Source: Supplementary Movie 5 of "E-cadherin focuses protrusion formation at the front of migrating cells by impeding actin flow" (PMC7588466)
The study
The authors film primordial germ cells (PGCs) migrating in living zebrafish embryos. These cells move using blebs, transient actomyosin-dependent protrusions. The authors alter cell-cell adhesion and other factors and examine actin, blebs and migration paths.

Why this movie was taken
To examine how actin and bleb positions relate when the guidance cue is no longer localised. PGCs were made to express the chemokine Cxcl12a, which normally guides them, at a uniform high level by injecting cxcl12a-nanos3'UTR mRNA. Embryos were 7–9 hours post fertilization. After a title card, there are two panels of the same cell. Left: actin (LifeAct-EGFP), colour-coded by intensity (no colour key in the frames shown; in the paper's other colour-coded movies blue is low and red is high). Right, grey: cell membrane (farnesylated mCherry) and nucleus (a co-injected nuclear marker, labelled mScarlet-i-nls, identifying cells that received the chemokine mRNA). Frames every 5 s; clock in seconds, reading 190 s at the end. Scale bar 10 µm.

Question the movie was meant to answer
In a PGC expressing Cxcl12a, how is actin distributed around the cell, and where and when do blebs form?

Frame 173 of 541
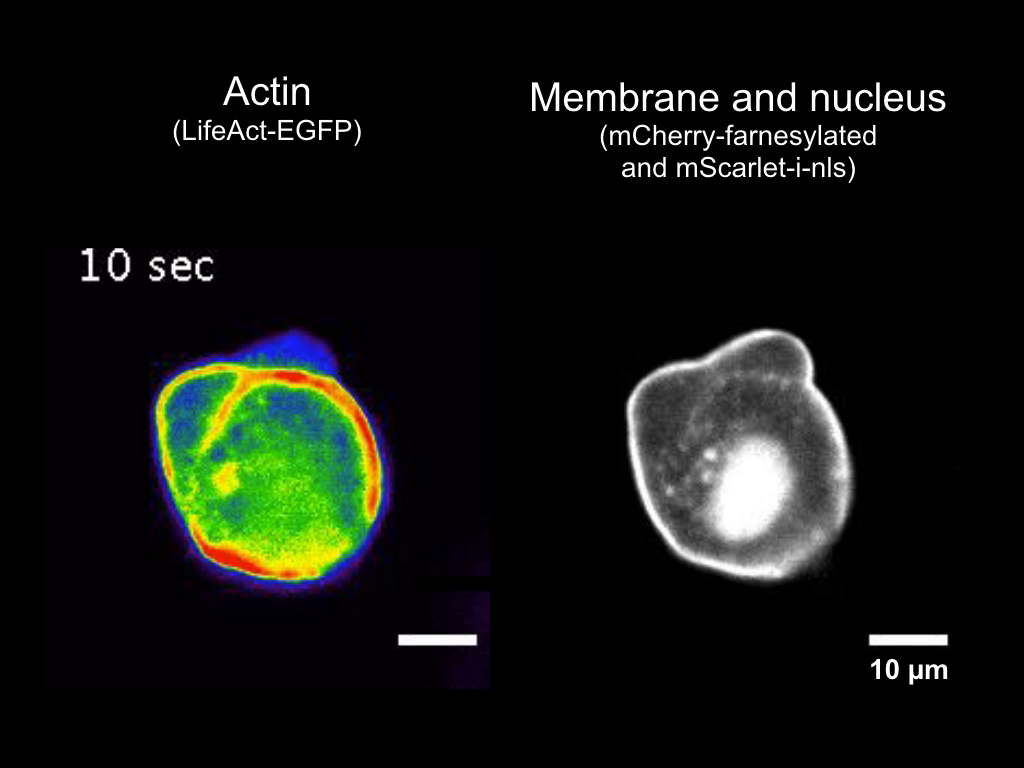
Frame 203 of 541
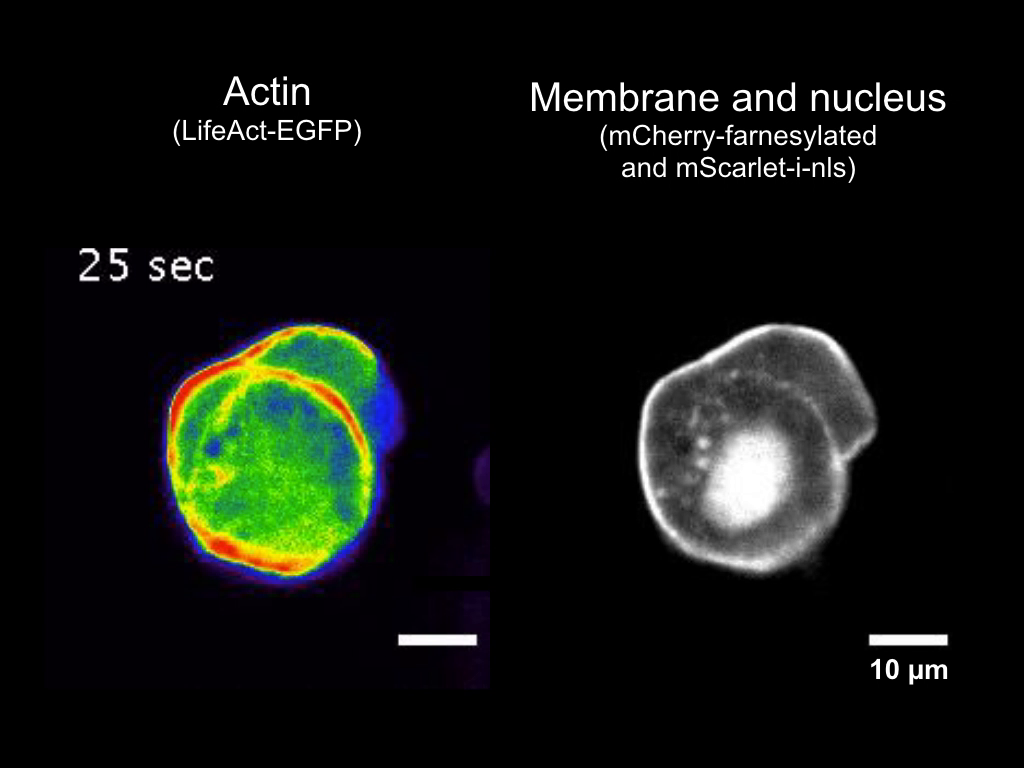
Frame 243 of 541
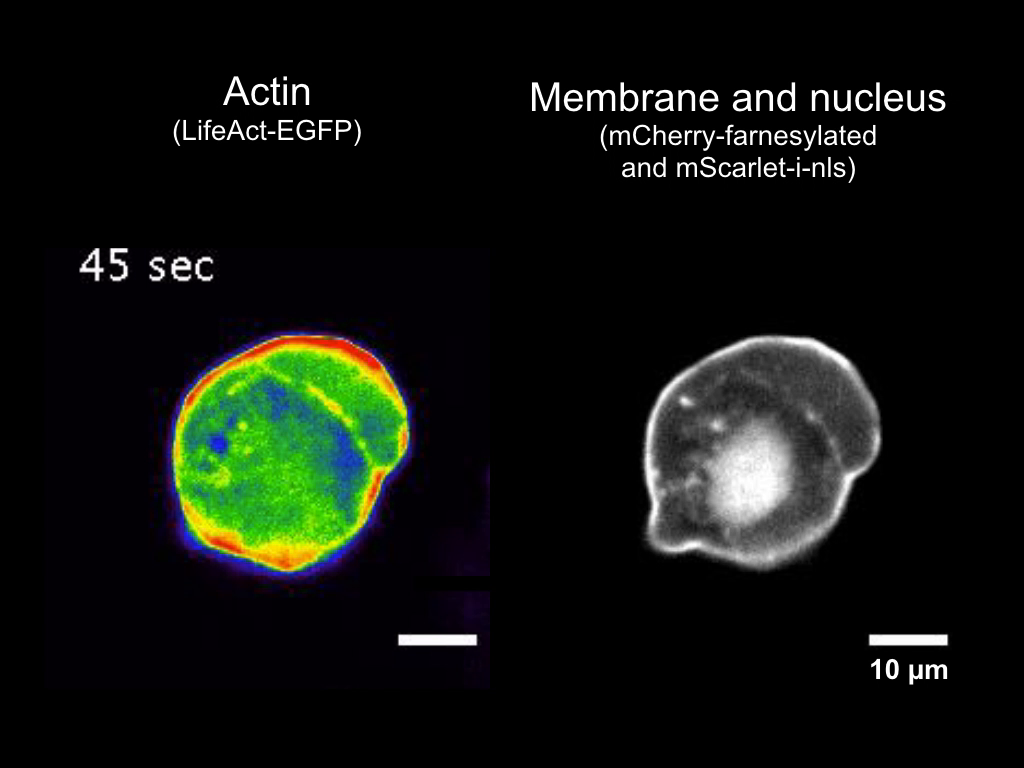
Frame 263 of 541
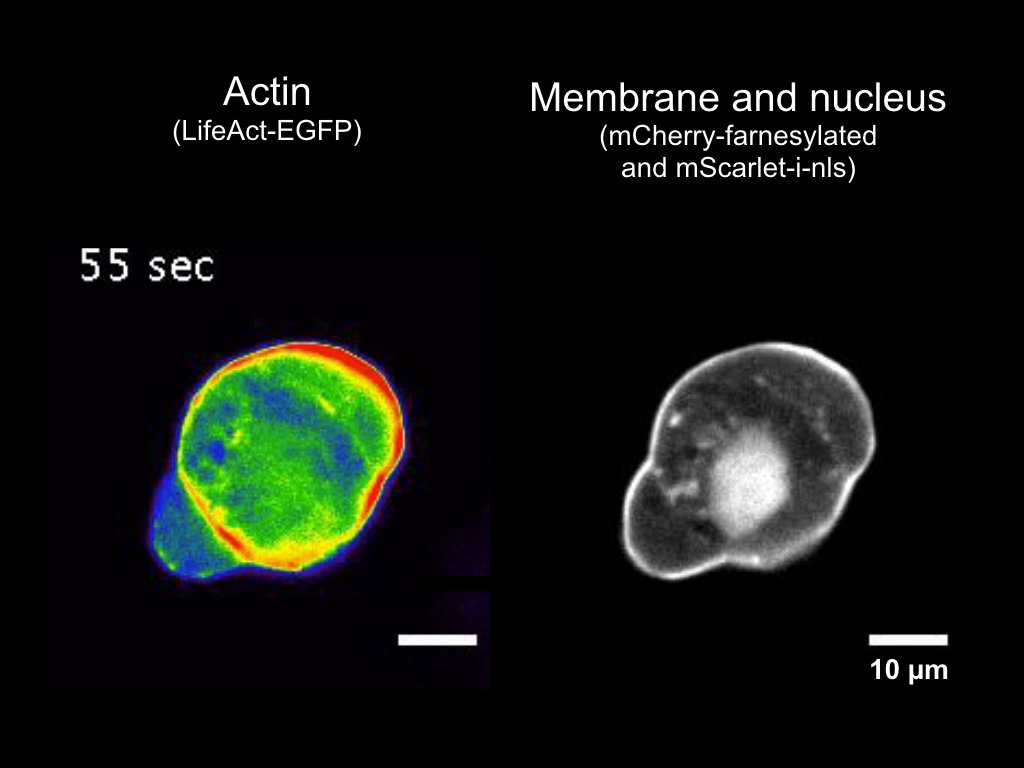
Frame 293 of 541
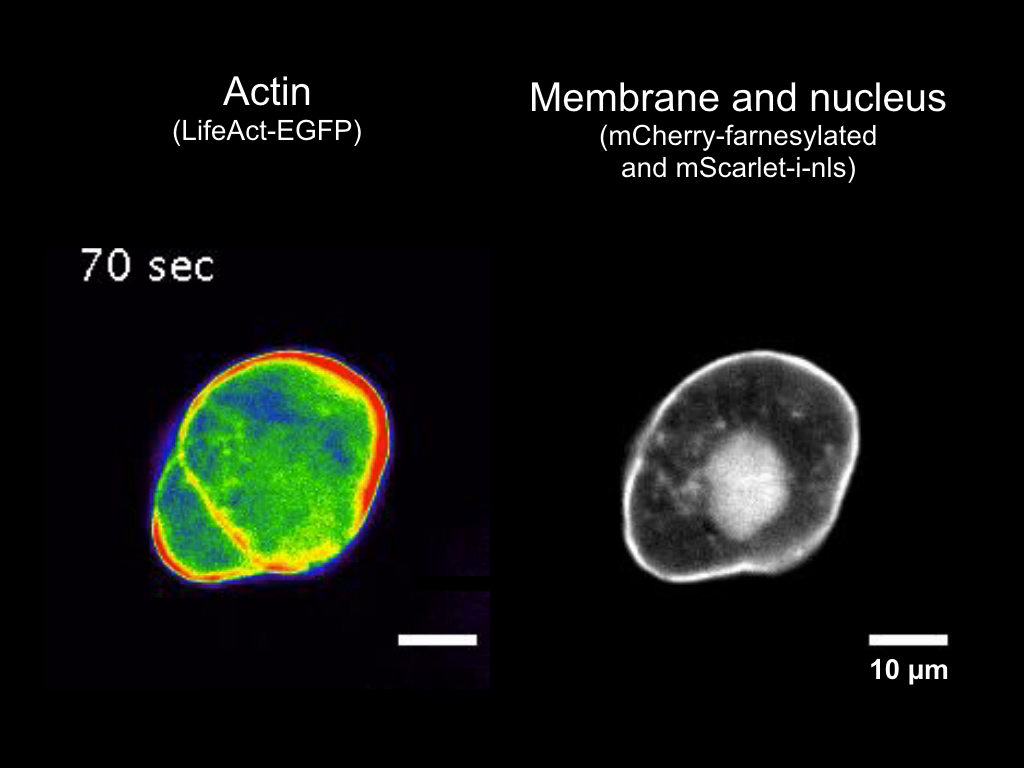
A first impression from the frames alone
Bleb onsets are nearly evenly spaced, about one every 35 s. Seen in this plane: new bleb episodes first appear at about 5, 40, 80, 110, 150 and 185 s, giving intervals of 35, 40, 30, 40 and 35 s although the sites change. This is tighter than expected from independent random firing at many sites. Each new onset comes roughly when the previous bleb has a dense rim and its old cortex is thinning. Inference: the whole cell may share a charge-and-release cycle, in which a bleb vents pressure and the cell must rebuild cortex and tension before another site gives way. Cxcl12a could saturate directional information while leaving this clock intact. The notes describe each bleb but not the regular spacing. Caveats: there are few intervals, sampling is 5 s, some blebs probably began out of plane, and a pocket at 65-70 s may be the true start of the fourth bleb, which would make the series less regular.

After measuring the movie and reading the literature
Even bleb spacing depends on how you count
In this one germ cell the six listed bleb starts really do come about 35 seconds apart, but the evenness weakens or goes once a bleb already growing at time zero, a pocket beginning outside the focal plane and two simultaneous blebs are counted, so a whole-cell bleb clock is not shown.

A germ cell flooded with its own guidance cue stops choosing a front and blebs around its edge. The first reader asked whether this hides a clock, one bleb about every 35 s.

The decisive tests cannot be run: no second apolar cell, no 3D recording, and no pressure or myosin signal is available. What follows concerns one cell, one plane and five intervals.

The onsets are real. Across 39 images 5 s apart, outlines confirm all six listed times to within 5 s: about 5, 45, 80, 110, 150 and 185 s. As listed, interval variation is 0.12.

The evenness depends on counting. Four events break it. A nearly actin-free bleb is already present at 0 s, starred by the authors too; its later actin gain matches blebs 5-10 s old, so it began 10-15 s before the '5 s' bleb (inferred). A pocket appears at 65 s beside the '80 s' site. Two distant sites swell at 190 s, and the 150 s event is faint. Alternative counts give variation of 0.21-0.51.

Some results go the other way. One detector setting reproduces 0.12, and firing with no dead time fits poorly: P 0.0001-0.0003 for the listed series, 0.004-0.010 with the earlier bleb, 0.03 with all events. But a large bleb hides others while it grows for 15-35 s. With a 25 s dead time the listed series has P 0.06; with the earlier bleb and 20 s, 0.41-0.66. In-plane area peaks at 25, 55 and 85 s look regular, yet the whole trace has no significant period (P 0.36). Some dead time is likely; a clock is not shown.

The shared charge-and-release cause is untested. Simultaneous and closely spaced blebs argue against it, and the dense-rim cue, though it fits five onsets, holds too often to discriminate. The nearest paper already models pressure falling with a bleb and recovering on retraction, and notes that simultaneous blebs occur. Nothing robust is left as new.

In Movie 6, none of three polarised cells blebbed regularly (variation 0.64-0.68); these are not replicates of the apolar state.

Growth also often travels clockwise, for example from 223 deg at 45 s to 78 deg at 95 s with a near pause at 70 s. Some 'onsets' may be one moving disturbance.

The source paper shows this cell's bleb positions, and frequency and angles for polarised cells, but no interval timing. I conclude that the times are correct and the clock is unsupported.

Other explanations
(a) Sideways spreading: growth runs clockwise from about 150 deg (0 s) to 3 deg (30 s), and from 223 deg (45 s) through 165 (65 s), 153 (75 s) and 130 (80 s) to 78 (95 s); a third run goes from 222 (110 s) to 183 (130 s) and slows. The 5 s and 80 s onsets may then be continuations. For: the pocket bridges 65-80 s. Against: growth almost stops at 70 s and the 80 s bleb has its own neck. About 50% for the 80 s onset; compatible with the main explanation. Sideways spread in both directions occurs in Movie 6.
(b) Whole-cell pressure charge-and-release cycle. For: listed CV 0.12; poor fit of firing without dead time. Against: two blebs at 190 s; two blebs 10-15 s apart near time zero; pocket at 65 s while the 45 s bleb's rim is still maturing (0.85); no period in in-plane area. The 'dense rim' cue fits 40, 80, 110, 150 and 185 s but fails at 5 s (0.59) and for the second site at 190 s, and rims stay above 0.9 for so long that it discriminates little. About 8%.
(c) Focus or drift: the outline shifts everywhere at 175 s and in-plane area falls from 614 to 583 um2, making the 185-190 s timing uncertain; the earlier onsets are real. About 10%, last onset only.

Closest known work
Nearest: PMC4632591 (passages read), a model in which a bleb lowers pressure and the cell repressurises on retraction; it says the drop should inhibit further blebs until the first retracts, and notes that multiple blebs are in fact seen simultaneously. Same: the charge-and-release idea. Differs: single axisymmetric bleb, no PGC timing. Left as new: only the listed interval series in 1 cell, which is not robust.
PMC6391022 (passages read): constant PGC volume and distant retraction as blebs inflate, including tumbling cells. Same: cell-wide mechanical coupling. Differs: no intervals in passages read.
PMC8260996 (passages read): apolar PGCs protrude in all directions; no timing in those passages.
PMC10110502 (passages read): PGC blebs per minute; no interval regularity in those passages.
PMC7588466 (source): frequency and angles only.

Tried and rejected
A random null without dead time was judged unfair as the only test, because a growing bleb hides another; its small P values are reported all the same. In-plane area as a cycle proxy: no significant period (P 0.36), and one slice cannot report volume. Rim maturity as the trigger: not selective. Movie 1 as control: too short. The Movie 6 comparison used a similar detector with 2.5 s steps and polarised cells, so it is only a rough contrast. The fringe map is noisy where young rims are dim, so only the 65-80 s pocket, also visible by eye, was used. The ten searches (and none beyond those listed were used as evidence) returned no report of regular bleb intervals in PGCs.

